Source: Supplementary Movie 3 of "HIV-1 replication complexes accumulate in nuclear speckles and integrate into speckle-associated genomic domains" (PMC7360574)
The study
The authors image HIV-1 replication complexes entering and moving within the nuclei of human cell lines, primary monocyte-derived macrophages and CD4+ T cells, and ask what controls where they go.

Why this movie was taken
It follows viral complexes in living macrophage nuclei during drug treatment. Macrophages were co-infected with two preparations of VSV-G pseudotyped HIV-1, one with integrase tagged with mNeonGreen (HIV-INmNG, green), the other with mCherry (HIV-INmCherry, red). Blue marks the nucleus (Hoechst according to the methods; it looks rim-like in Ex-2, so the dye there is uncertain). Two examples, labelled in the frames: Ex-1, +PF74, a drug that binds the viral capsid protein (25 µM in the methods); Ex-2, +3% hexanediol. Small coloured circles and lines are software tracks (+/- 5 frames), not fluorescence. Filming begins at 72 h post infection; the methods give one time point every 10 s. Ex-2 ends at a printed 41 min 12 s. Scale bar length is not stated in the text available.

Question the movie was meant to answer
How do the labelled viral complexes in the nucleus behave over time in the presence of each drug?

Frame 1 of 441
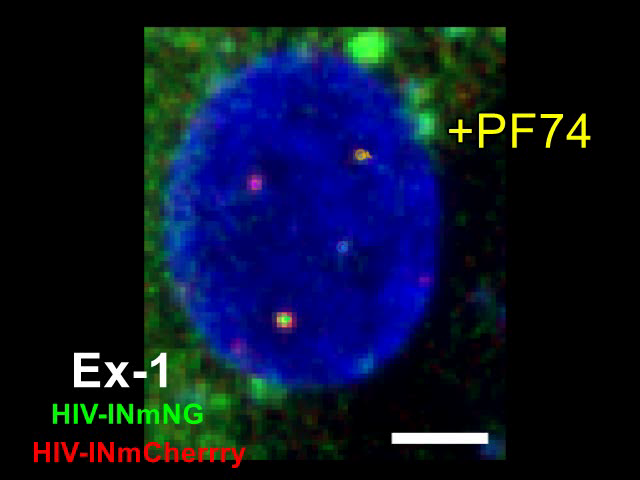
The system is the nucleus of a resting human macrophage three days after infection. Because these cells rarely divide, HIV-1 must pass through intact nuclear pores, and other work shows that capsid protein stays with the viral complex inside. There the host factor CPSF6 binds a capsid pocket and helps carry complexes away from the envelope, toward nuclear speckles, where several can gather. PF74 occupies the same pocket, so it tests whether capsid–host contacts still hold complexes in place. The two integrase tags mark complexes from separate virus preparations, so a spot carrying both reports at least two virions' complexes closer together than the microscope can resolve.

In this PF74-treated cell, complexes have already reached the nuclear interior. One bright focus, well inside the envelope, carries both mNeonGreen and mCherry at the edges of its track mark, so complexes from different virions have probably clustered. A second focus shows mCherry plus weaker mNeonGreen around its mark and may be mixed too. Of two further tracked sites, one is faint and nearly central, and the track overlays leave their label composition unclear. Weaker signals at the nuclear edge could be complexes at the envelope or just outside it, while abundant integrase signal in the cytoplasm probably includes virus held in endosomes, plus some autofluorescence. A single frame cannot yet show mobility or any drug effect.

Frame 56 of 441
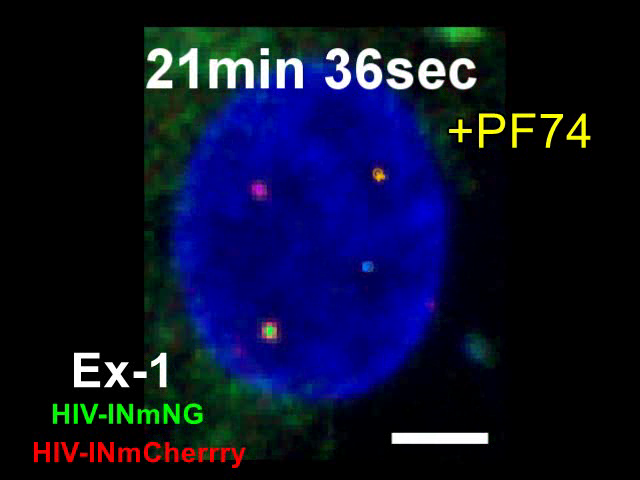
The PF74-treated nucleus keeps all four tracked viral complexes in its interior for about 21 minutes, and they move slowly and only locally. Each software track stays a small tangle over a few minutes, the pattern expected when complexes are tethered or caged by chromatin or a nuclear compartment rather than diffusing freely. Most of the larger displacement belongs to the nucleus: the bright cluster and the magenta- and orange-tracked complexes turn together by about 9 degrees and keep nearly the same triangle. The faint blue-tracked complex is the exception. It ends roughly a fifth to a quarter farther from the bright cluster and from the magenta-tracked complex, so local chromatin shift or its own slow motion adds to the turning, although tilt of the nucleus could contribute.

The bright focus still carries both integrase tags, so its complexes have not visibly separated. PF74 has therefore not caused rapid dispersal here. CPSF6 contacts may persist, or other interactions may confine the complexes. In another study, clusters leaving speckles after capsid-binding drugs stayed densely clustered [PMC12811339], so intact clusters do not exclude an earlier exit; drug timing is unknown and speckles are unlabelled.

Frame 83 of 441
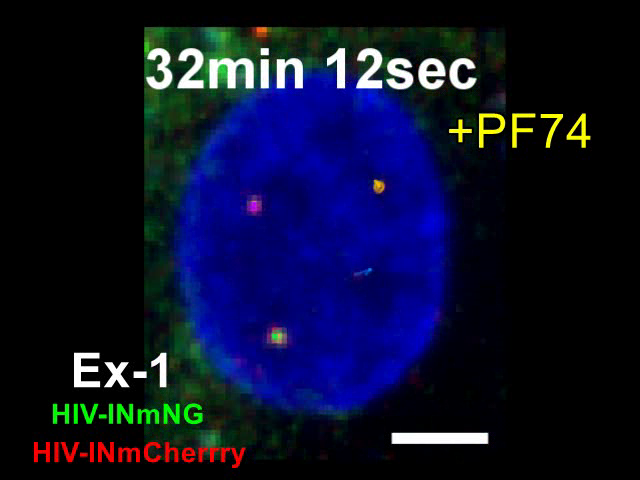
The PF74-treated nucleus still confines its viral complexes over these ten minutes, but one of them makes a slow local shift. The magenta-tracked complex moves about a tenth closer to the bright cluster by 27 minutes, then drifts part of the way back by 32 minutes, while the nuclear outline and the other complexes mostly share a common drift. An out-and-back shift of this kind fits chromatin that flexes around a tethered complex better than directed transport, though tilt could add to it.

The faint, nearly central complex behaves like its neighbours until about 30 minutes. Its track then stretches into a short, nearly straight line while theirs remain compact. By the last time point a weak mCherry signal lies at the near end of that line, on the side where the excursion began. The complex has therefore either returned at once or never left, and localization error on so weak a signal is the simpler reading. This one excursion does not show that PF74 released it.

The brightest focus keeps both integrase tags, so this cluster still shows no separation. The magenta-tracked focus keeps a pale fringe of mNeonGreen alongside mCherry, which supports the case that it too may contain complexes from more than one virion.

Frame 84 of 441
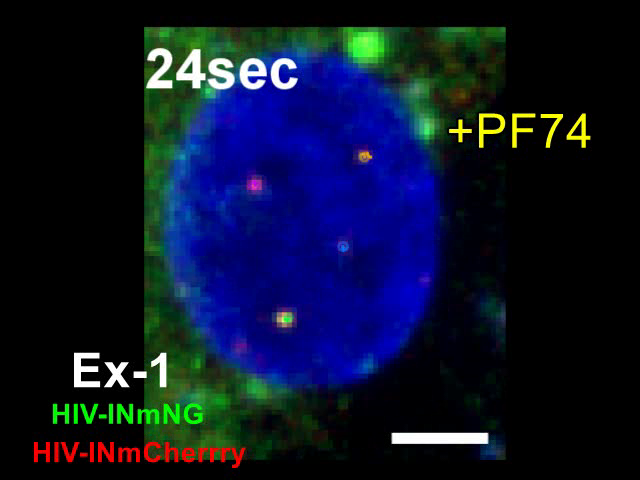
The jump between these frames is not a viral event: the printed clock falls from 32 min 12 s to 24 s, so the same PF74-treated nucleus is almost certainly being replayed from its start. The apparent shift of all four complexes and the brighter perinuclear integrase signal are not sudden responses to the drug.

The restart does place start and end side by side. Over half an hour the same four complexes stayed in the nuclear interior, and the brightest cluster kept both integrase tags. The cluster and the orange- and magenta-tracked complexes turned together by about 7 degrees with only modest changes in spacing. The faint blue-tracked complex moved on its own, ending about a quarter farther from the bright cluster although the nucleus did not clearly widen. That supports a local chromatin rearrangement or slow independent motion, though tilting of the nucleus could contribute. The orange-tracked complex shows an mCherry fringe at the start that is weaker by the end; photobleaching or focus drift could explain this as readily as integrase loss. So PF74 produced no obvious dispersal or exit here, but without an untreated nucleus its effect on mobility remains unknown.

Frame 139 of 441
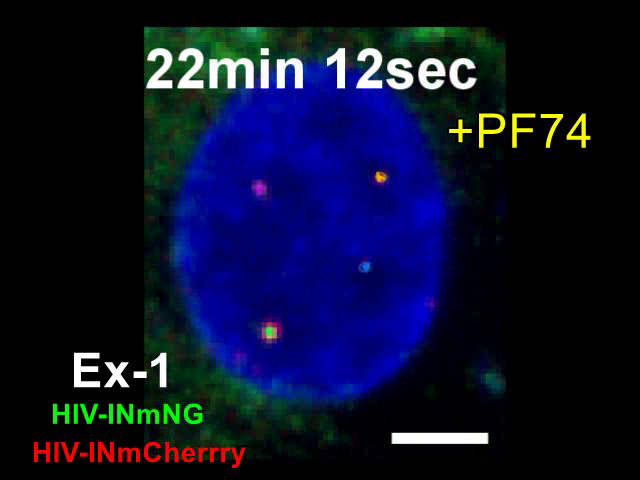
Replayed from its start, the PF74-treated nucleus again holds all four viral complexes in its interior for 22 minutes, so this is a closer look at the same cell and not a second test of the drug. Much of their travel belongs to the nucleus itself. The magenta-tracked complex, its orange-tracked neighbour and the bright two-tag cluster turn together by about 10 degrees, keeping nearly the same triangle as the nucleus drifts. Cytoskeletal forces acting through the envelope commonly turn nuclei this way.

Turning does not explain everything. The faint blue-tracked complex gradually moves more than a quarter farther from the bright cluster, mostly between about 4 and 18 minutes, and also away from the magenta-tracked complex. Its distance to the orange-tracked complex hardly changes, but the orange-tracked complex itself does not retreat from the cluster: it stays in step with the other two while the blue-tracked one swings around it. A small chromatin region carrying only the faint complex probably shifted, or it moved slowly on its own; unequal depth in a tilting nucleus could mimic part of this. Tracks over shorter times remain small tangles, so the complexes stay locally confined, and none visibly splits, merges or leaves.

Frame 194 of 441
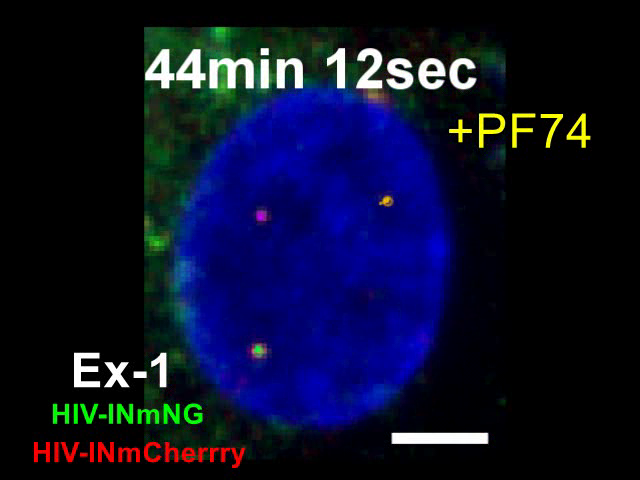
Three viral complexes stay tracked and confined in the PF74-treated nucleus, while the fourth fades rather than leaves. Its blue track makes its last detection just after 32 minutes, back at the near end of the stretched line; a weak, flickering mCherry focus remains at that site and is only just detectable by 44 minutes. The complex therefore carries mainly mCherry, and photobleaching, defocus or gradual loss of integrase could all dim it. The quick return on so faint a signal favours localization error for that excursion over escape from a cage.

The others are not wholly still. The magenta-tracked complex first moves about a tenth closer to the bright cluster, by 27 minutes, and returns part of the way by 32 minutes, the same excursion seen in the first pass. From about 33 minutes the two-tag cluster shifts sideways, ending about 6 percent farther from the orange-tracked complex, while the orange- and magenta-tracked pair keep nearly the same spacing and orientation until about 42 minutes. Simple rotation of the nucleus cannot produce either movement. The chromatin or compartment around each complex probably flexed, carrying it along, though tilt may contribute. Even after 44 minutes of filming, PF74 has not visibly pulled the cluster apart.

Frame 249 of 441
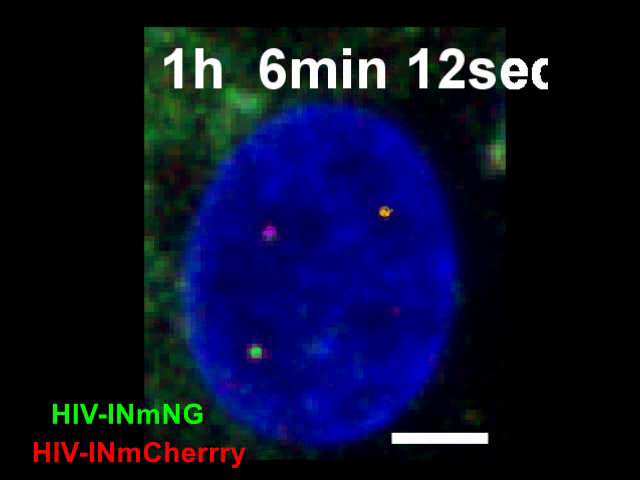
The PF74-treated nucleus still holds its viral complexes inside after 66 minutes, but their spacing keeps changing. The brightest cluster and the magenta-tracked complex draw closer by about a tenth by 52 minutes, then fluctuate and end still closer than they began. The orange-tracked complex approaches the magenta-tracked one mostly after about 55 minutes, again by a little under a tenth, and comes slightly nearer the cluster after about 57 minutes. The nuclear outline hardly changes and these pairs do not turn together, so slow back-and-forth chromatin movement fits better than rotation or directed transport, although tilt remains possible.

The cluster still shows both integrase tags in one compact focus, yet it has grown dimmer. The mCherry and mNeonGreen at its edges have each fallen by more than half since filming began, and the mCherry of the magenta-tracked complex by a similar fraction. Fading of separate complexes together fits photobleaching or a focus change best, but gradual loss of integrase or of whole complexes from the cluster cannot be excluded.

The faint mCherry focus is hard to find near 59 minutes and then returns closer to the envelope, if it is the same complex, so a change of depth probably adds to its dimming. Diffuse mNeonGreen patches appearing late near the cluster lack discrete foci, so they are probably out-of-focus signal, not new complexes.

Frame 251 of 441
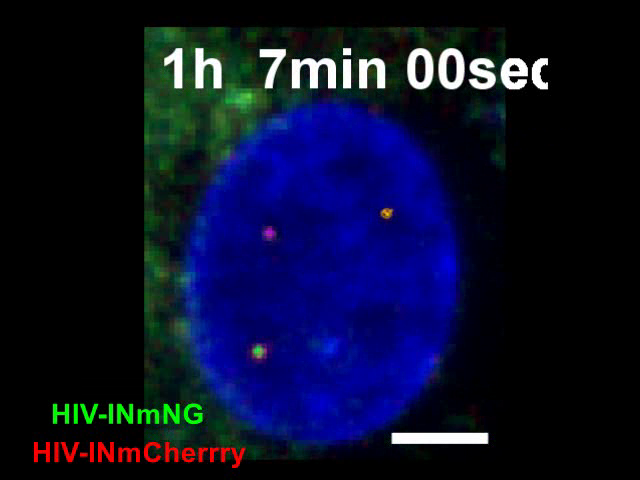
The PF74-treated nucleus keeps its three tracked viral complexes confined over these 48 seconds. Each shifts only slightly, within the range of its earlier jiggling, and the brightest cluster still carries both integrase tags.

The faint mCherry focus dims and is barely detectable by the last time point, without visibly moving first. Loss this quick after its earlier return fits a weak complex slipping out of focus or below the noise better than steady bleaching, and it is not evidence of nuclear exit. An mCherry spot at the nearby nuclear edge flickers back while that focus is still visible, so it is a separate signal, either at the envelope or just outside it.

Outside the nucleus, a bright body with both tags fades from view over the same interval. It is probably an endosome holding virus that moved out of the plane or imaged area, which would contrast with the restrained complexes inside.

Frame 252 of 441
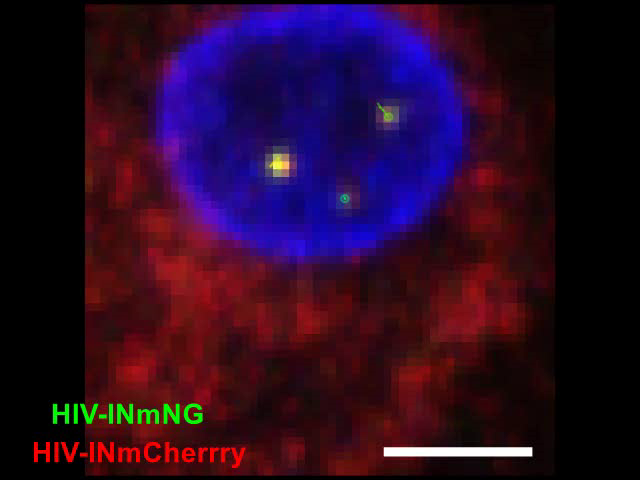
The movie cuts to a different macrophage here, presumably Ex-2 with 3% hexanediol, although this frame carries no drug label, so nothing between these images is a response of the PF74-treated cell. Hexanediol weakens the hydrophobic contacts that hold many protein condensates together. It therefore asks whether viral complexes in the nucleus depend on such a compartment, rather than on the capsid pocket that PF74 occupies.

Three tracked complexes lie inside this nucleus, clear of its strongly marked rim. The brightest shows both mNeonGreen and mCherry around its track, so complexes from different virions have probably clustered. A second has a pale halo consistent with both tags, while the third is too faint and covered to classify. One short straight track hints at movement, but a few positions cannot separate it from nuclear drift or localization error. Patchy mCherry in the cytoplasm probably includes virus in endosomes, plus some autofluorescence.

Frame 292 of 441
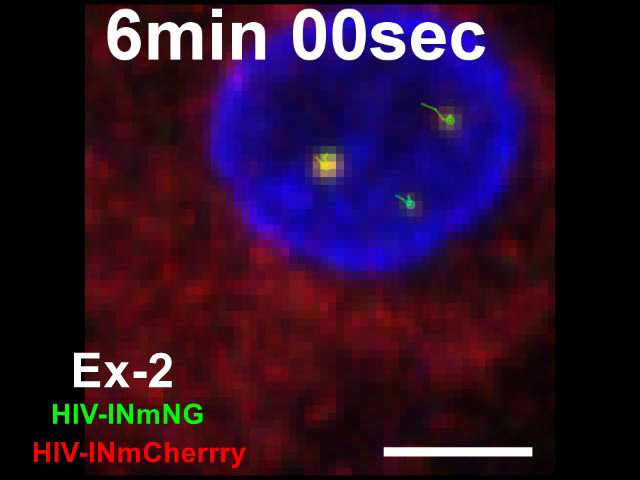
The macrophage nucleus, now labelled Ex-2, keeps all three viral complexes inside for six minutes, and the brightest stays a compact focus carrying both integrase tags. No drug label has appeared, so these minutes probably show how the complexes behave before hexanediol, and the cluster's cohesion here says nothing yet about a condensate.

Much of the travel is nuclear drift: outline and complexes shift the same way, fastest after about 4½ minutes, so the straight tracks at the end are largely passive. Drift is not the whole story. The teal-tracked complex moves about a quarter farther from the bright cluster, mostly between 1 and 4 minutes, and the green-tracked one moves away only late, its track stretching more than its neighbours'. Their own spacing ends nearly unchanged and the nucleus barely widens, so internal chromatin shift or independent motion probably contributes, although tilt could too. Spacings can therefore change by a quarter within minutes when no drug is labelled.

The faintest complex now shows both pinkish and yellowish fringes, so it may also carry both tags.

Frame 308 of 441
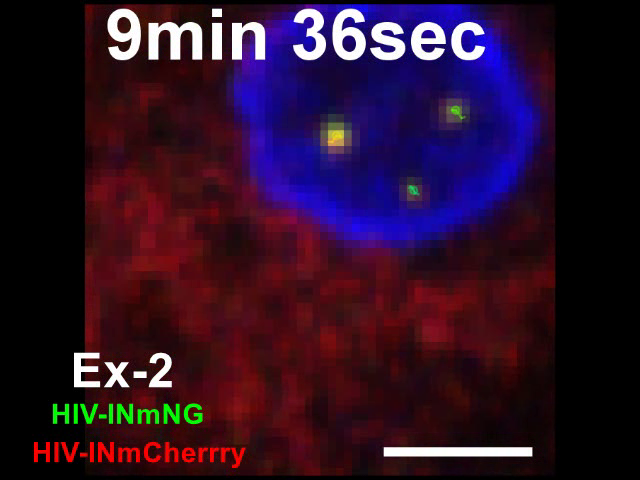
The Ex-2 nucleus, still without a drug label, keeps turning and drifting while all three viral complexes stay confined inside it. Lines joining the brightest cluster to either neighbour rotate the same way by roughly 8 to 9 degrees, gradually, so the nucleus probably carries the complexes as it turns. The line between the two fainter complexes turns only about 3 degrees, and the green-tracked complex comes slightly closer to the cluster, reversing some of its late separation. That reversal fits back-and-forth chromatin movement or tilt better than lasting release from a tether.

The envelope near the cluster flattens and briefly dents inward around 9 minutes, while the nucleus shifts away from that side. Cytoskeletal force pushing on the nucleus could cause both.

The cluster still carries both integrase tags in one compact focus, and the long tracks have shrunk to small tangles. mCherry and mNeonGreen fluctuate in relative strength between time points, probably from noise or sequential imaging, so no integrase loss or cluster breakup is evident.

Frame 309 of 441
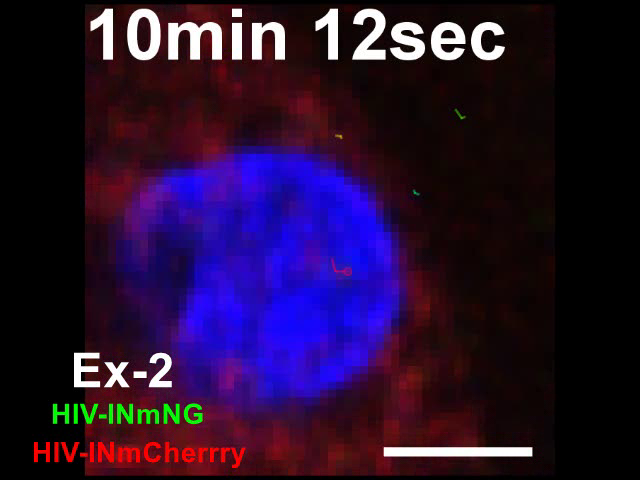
The nucleus seems to jump and change form between two time points 36 seconds apart. That is no longer than the usual spacing between fresh images here, so no long gap in filming need be hidden. Nucleus and surrounding cytoplasm shift together by a large part of a nuclear width, and dye now fills a nucleus with an indented side where it previously marked mainly the rim. A stage and focus shift, perhaps as drug was being added, would explain both, with imaging nearer the top or bottom of the nucleus; it is probably the same nucleus, though that cannot be confirmed. Concentrated hexanediol could also shrink or dent a cell by osmosis, but that would not move the whole field.

All three clear foci are missing, including the bright two-tag cluster, but a complex outside the focal plane would vanish too, so this is not evidence that hexanediol dissolved it. The old tracks now lie outside the nucleus because they mark earlier positions, not viral exit. A new track inside marks a site where any focus is too faint to identify. No drug label has yet been shown, so the preceding minutes may be a pre-drug baseline.

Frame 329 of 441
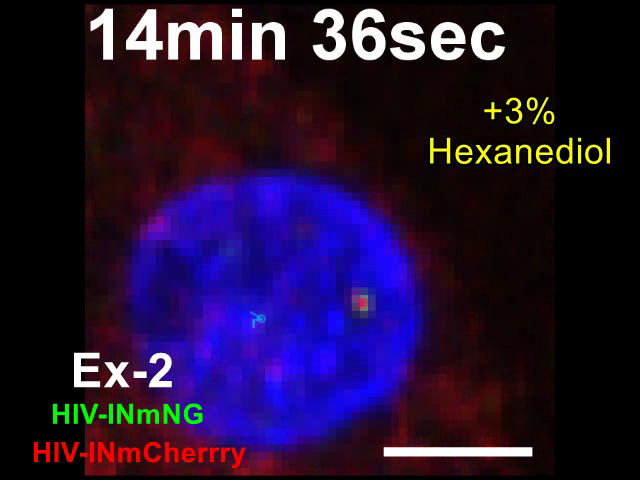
A two-tag viral complex is still compact about four minutes into hexanediol. The drug label first appears at 10 min 12 s, so the earlier Ex-2 minutes were most likely an untreated baseline. The focus is barely detectable at first, gains a pale halo by about 13 minutes, then shows clear mNeonGreen and mCherry at 14½ minutes. Over the same last step the nucleus loses most of its indentation and its rim sharpens, so a return of the focal plane explains the brightening better than new integrase or fresh clustering. It is probably one of the original three complexes, but not clearly the brightest: it lies toward the side of the nucleus that the green-tracked complex occupied before the break, and its identity remains uncertain.

The complex stays in small tangles and drifts with the nucleus, so hexanediol has neither dissolved it nor obviously freed it so far. A capsid- or chromatin-based attachment might resist the drug. The second, newly tracked site lacks a distinct focus and remains doubtful.

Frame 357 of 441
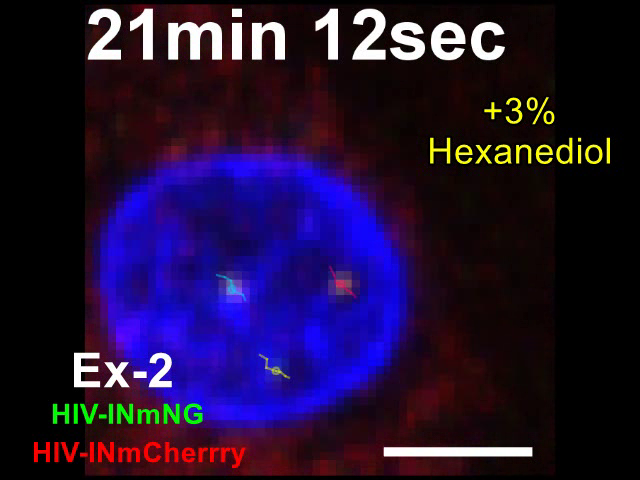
The hexanediol-treated nucleus still holds its compact two-tag viral complex almost 11 minutes after the drug label appeared, and two more tracked complexes have come back into view. The cyan-tracked site, which I called doubtful, is real: from about 20 minutes it shows a pale focus consistent with both tags. A third, yellow-tracked site appears by then but is too faint to classify. Over the same minutes the nucleus rounds up and its rim sharpens, so a returning focal plane explains these appearances better than new clustering. They are probably the original three complexes.

The cyan-tracked complex's straight excursion near 16 minutes came while its signal was barely detectable, so it is probably localization error; its spacing from the bright focus ends little changed. At the end all three tracks stretch nearly in parallel as the nucleus drifts, so this motion is mostly passive. In other work hexanediol dissolves sensitive condensates within minutes, but no speckle marker here shows whether it did.

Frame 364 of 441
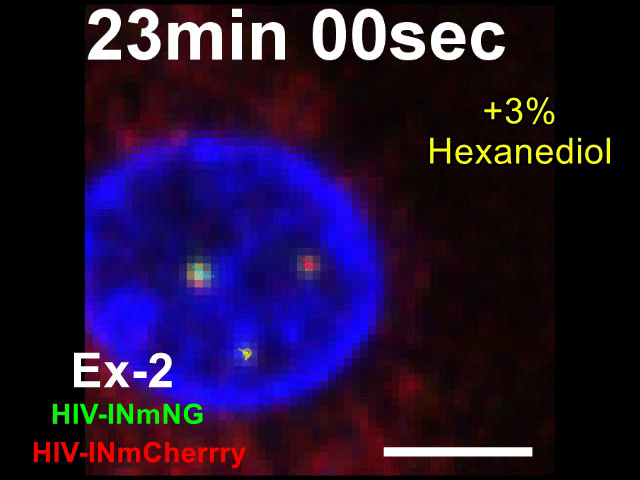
The hexanediol-treated nucleus carries its three viral complexes along almost as a rigid unit: it drifts and turns about 3 degrees, while the spacing between every pair stays essentially unchanged. Complexes floating free after loss of a condensate should drift apart from one another, so each probably remains attached to, or caged by, chromatin that moves with the nucleus. Their tracks have also shrunk from parallel stretches to small tangles.

The cyan-tracked complex brightens within one time point and now clearly carries mNeonGreen and mCherry in a compact focus. The yellow-tracked one gains a pale halo soon after, possibly from both tags. With no focus seen joining another, the continuing return of the focal plane explains this better than new clustering. The cyan-tracked complex now outshines its neighbours and holds the place in the triangle that the brightest cluster held before the break, so it is probably that original cluster, and the red- and yellow-tracked complexes its two former neighbours. The triangle's proportions are not identical, so the match is likely rather than certain. More than 12 minutes after the drug label appeared, neither of the two brighter foci has visibly broken up.

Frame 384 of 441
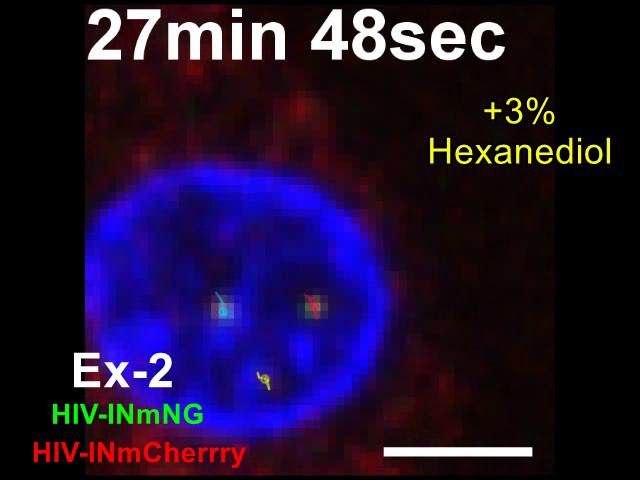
The hexanediol-treated nucleus now draws its three viral complexes toward one another instead of letting them scatter. All three spacings shrink by roughly 11 to 18 percent, mostly after about 24 minutes, while the triangle they form keeps nearly the same shape and the height of the nuclear outline falls only about 2 percent. Simple tilting would shorten mainly one direction, so the chromatin holding the complexes has probably compacted or deformed. In other human cells, hexanediol condenses chromatin, more strongly at higher doses [PMC7898662], but a focus change could contribute here. The drug need not be the cause: one spacing in this cell changed by a quarter before any drug label, though then only some pairs moved. The earlier near-rigid behaviour therefore did not last, though shared inward movement still argues against free diffusion.

The nucleus also drifts, fastest in the last minute, when the cyan and red tracks stretch nearly in parallel. The red-tracked focus now shows an mNeonGreen fringe, supporting a mixed cluster. The cyan-tracked focus fluctuates in tag balance and ends dimmer, and the yellow-tracked halo fades. Neither visibly fragments, and no complexes merge about 17 minutes after the drug label appeared.

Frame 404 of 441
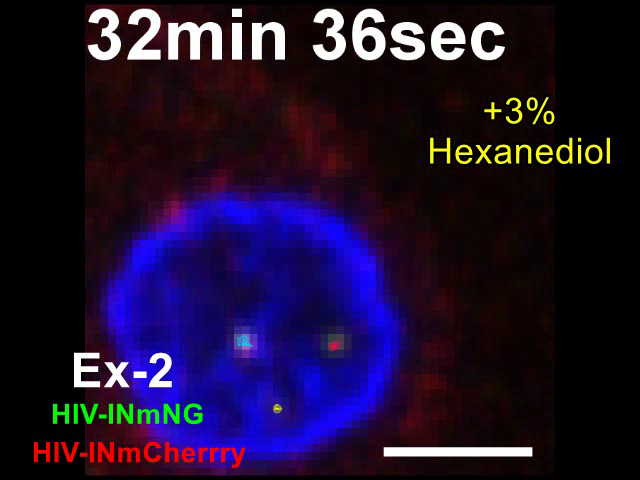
The hexanediol-treated nucleus is again moving its viral complexes mainly as a group. All three shift with the nucleus, and the lines joining them turn the same way by roughly 4 to 7 degrees. The inward contraction reported earlier has stopped: spacing between the cyan- and red-tracked complexes fluctuates but ends almost unchanged, with no return to the wider arrangement. If chromatin compacted, it has neither continued nor relaxed measurably, and it still appears to hold the complexes.

The yellow-tracked complex wanders more than its neighbours until about 30 minutes, then its track shrinks to a dot. With no clear focus there, localization error or few detections explain this better than release and recapture. The other two remain compact, with flickering mNeonGreen and mCherry, about 22 minutes after the drug label appeared. So clusters in this nucleus resist hexanediol without visible breakup.

An mCherry focus appears at the nuclear edge by 31 minutes and overlaps the rim slightly, possibly an endosome or virus at the envelope; no entry is seen.

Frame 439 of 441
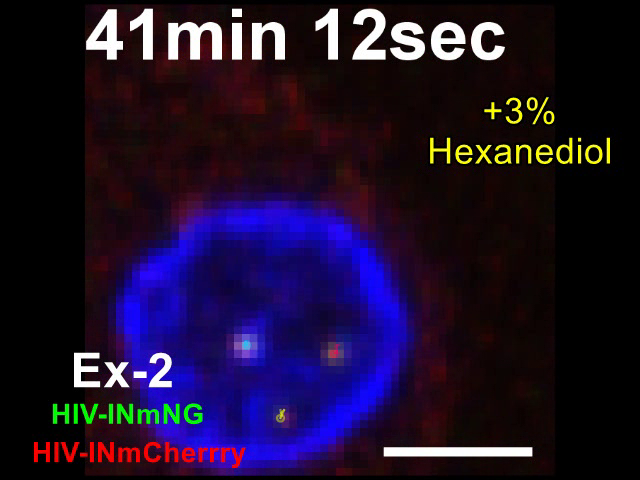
The red-tracked viral complex moves back and forth inside the hexanediol-treated nucleus rather than being released. By 35 minutes it has shifted away from the yellow-tracked complex, widening their spacing by roughly 10 to 15 percent until about 36 minutes. It then returns, ending close to its starting spacing. The cyan-tracked complex hardly moves, so nuclear turning alone cannot explain this. Flexing of tethered chromatin fits best, although tilt may contribute as the nucleus drifts and its envelope becomes more indented on one side.

The yellow-tracked complex gains a pale, pinkish halo from about 38 minutes, so a real focus containing mCherry probably lies there; its earlier absence was likely a focus limit. The mCherry spot at the envelope fades without entering the nucleus.

Nearly 31 minutes after the drug label appeared, the cyan- and red-tracked clusters remain compact and carry both tags. Their cohesion therefore does not visibly depend on hexanediol-sensitive contacts, though without a speckle marker we cannot tell whether the surrounding compartment dissolved.

